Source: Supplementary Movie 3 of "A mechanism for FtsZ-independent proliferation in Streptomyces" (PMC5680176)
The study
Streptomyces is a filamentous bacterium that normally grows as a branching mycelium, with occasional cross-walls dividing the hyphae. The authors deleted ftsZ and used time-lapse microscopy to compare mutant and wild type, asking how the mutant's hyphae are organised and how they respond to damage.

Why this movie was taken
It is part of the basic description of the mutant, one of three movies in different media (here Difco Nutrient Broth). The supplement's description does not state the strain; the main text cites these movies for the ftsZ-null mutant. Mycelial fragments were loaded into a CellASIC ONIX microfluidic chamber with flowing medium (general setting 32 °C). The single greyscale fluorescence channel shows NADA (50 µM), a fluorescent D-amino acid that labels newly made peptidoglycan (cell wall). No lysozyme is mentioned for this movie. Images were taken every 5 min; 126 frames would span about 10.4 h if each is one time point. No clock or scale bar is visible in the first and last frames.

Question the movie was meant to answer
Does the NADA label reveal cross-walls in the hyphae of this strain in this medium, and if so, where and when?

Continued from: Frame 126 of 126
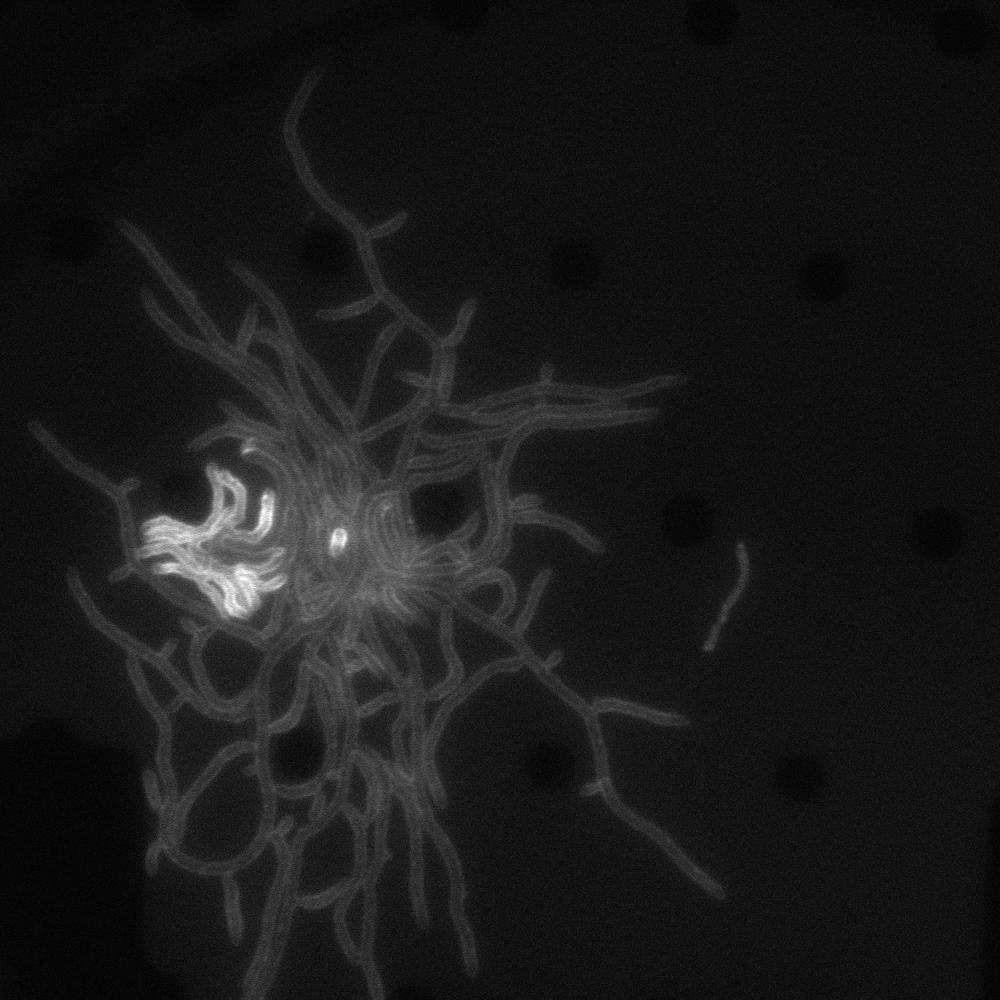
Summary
*Streptomyces* extends hyphae by building peptidoglycan at their tips, and branching creates new tips, so a mycelium can expand without dividing. NADA reports that wall-building. Here three weakly labelled fragments showed no clear growth for the first hour or more, although side-wall label that survived a brief loss of dye was already building up. By about 2.4 h (nominal 5-min interval), the longest had a labelled polar cap. By 3.8 h it was growing from both ends, and by 4.9 h it had four tips, two of them from branches. Tips then kept a roughly constant pace while their number rose, to more than a dozen by 7.8 h and a dense mycelium by 10.4 h. DivIVA probably seeded these poles, but it was not imaged.

The shorter neighbour swelled into a lobed, intensely labelled bulb by 4.9 h and made a curved, many-lobed mass by 8.5 h. From about 9 h, its lobes lengthened into finger-like hyphae. The distant fragment never lengthened. At about 4.4 h it more than doubled in brightness along its whole length within 5 min, probably because its membrane failed and dye entered.

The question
This movie answers partly. NADA outlines side walls well, but I saw no clear cross-wall in any open, resolvable hypha, best judged in frames 60, 103 and 126. This fits an *ftsZ*-null strain; in *S. coelicolor*, fluorescent D-amino acids likewise labelled no cross-walls in an *ftsZ*-null mutant [PMC4990651]. The best candidate is a bright line across the arch branch's base (about frames 78–108). It was strong from the branch's start and may be heavily labelled wall at the branch site, but a basal septum is not excluded. The line on the hypha curving round the bright cluster (frame 126) lies at the fold of a buckled branch. Rung-like bridges among the lower hyphae were branches.

The crowded centre and glaring cluster cannot be judged. Walls made before labelling might stay unlabelled, weak or rare ones could be missed, and membranes without peptidoglycan, reported in *S. coelicolor* [PMC4990651], would not show. With no wild type here, the movie does not show that NADA would reveal a septum under these conditions.

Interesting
The distant fragment filled from end to end between two frames (53 and 54). When the dye later dipped, it lost about a fifth of its signal and regained it, while the mycelium lost almost none. I am confident of the step and fairly confident of leakage. Loss of the whole fragment at once suggests no internal wall contained the damage, which may be a cost of living without FtsZ. Wounding wild-type and mutant hyphae at one point in a membrane-impermeant dye would test this.

The shorter fragment became many-poled and far more strongly labelled than its neighbour in the same medium. Its damaged wall may have triggered many competing poles, or its enzymes may exchange more NADA or trim less of it. I am sure of the contrast, not the cause. DivIVA-mCherry imaging after controlled breakage, and labelling of carboxypeptidase mutants, would test this.

Established tips kept their pace while tip number rose: the upper tip advanced about five to six hyphal widths per hour from 4.9 h to the end, while the labelled area doubled about every 1.5 h. Overall growth may therefore be limited by how often poles form rather than by sharing among tips, although the cluster's slower fingers suggest local competition. Tracking every tip while varying nutrients or DivIVA levels would test it.

Hyphae turned at a pillar and the barrier, one blocked branch folded into a hairpin, and a loop in the crowded centre jumped within 5 min. Contact and buckling probably steer growth, with moderate confidence. Chambers with different pillar spacing, combined with osmotic shifts that lower turgor, would test this.

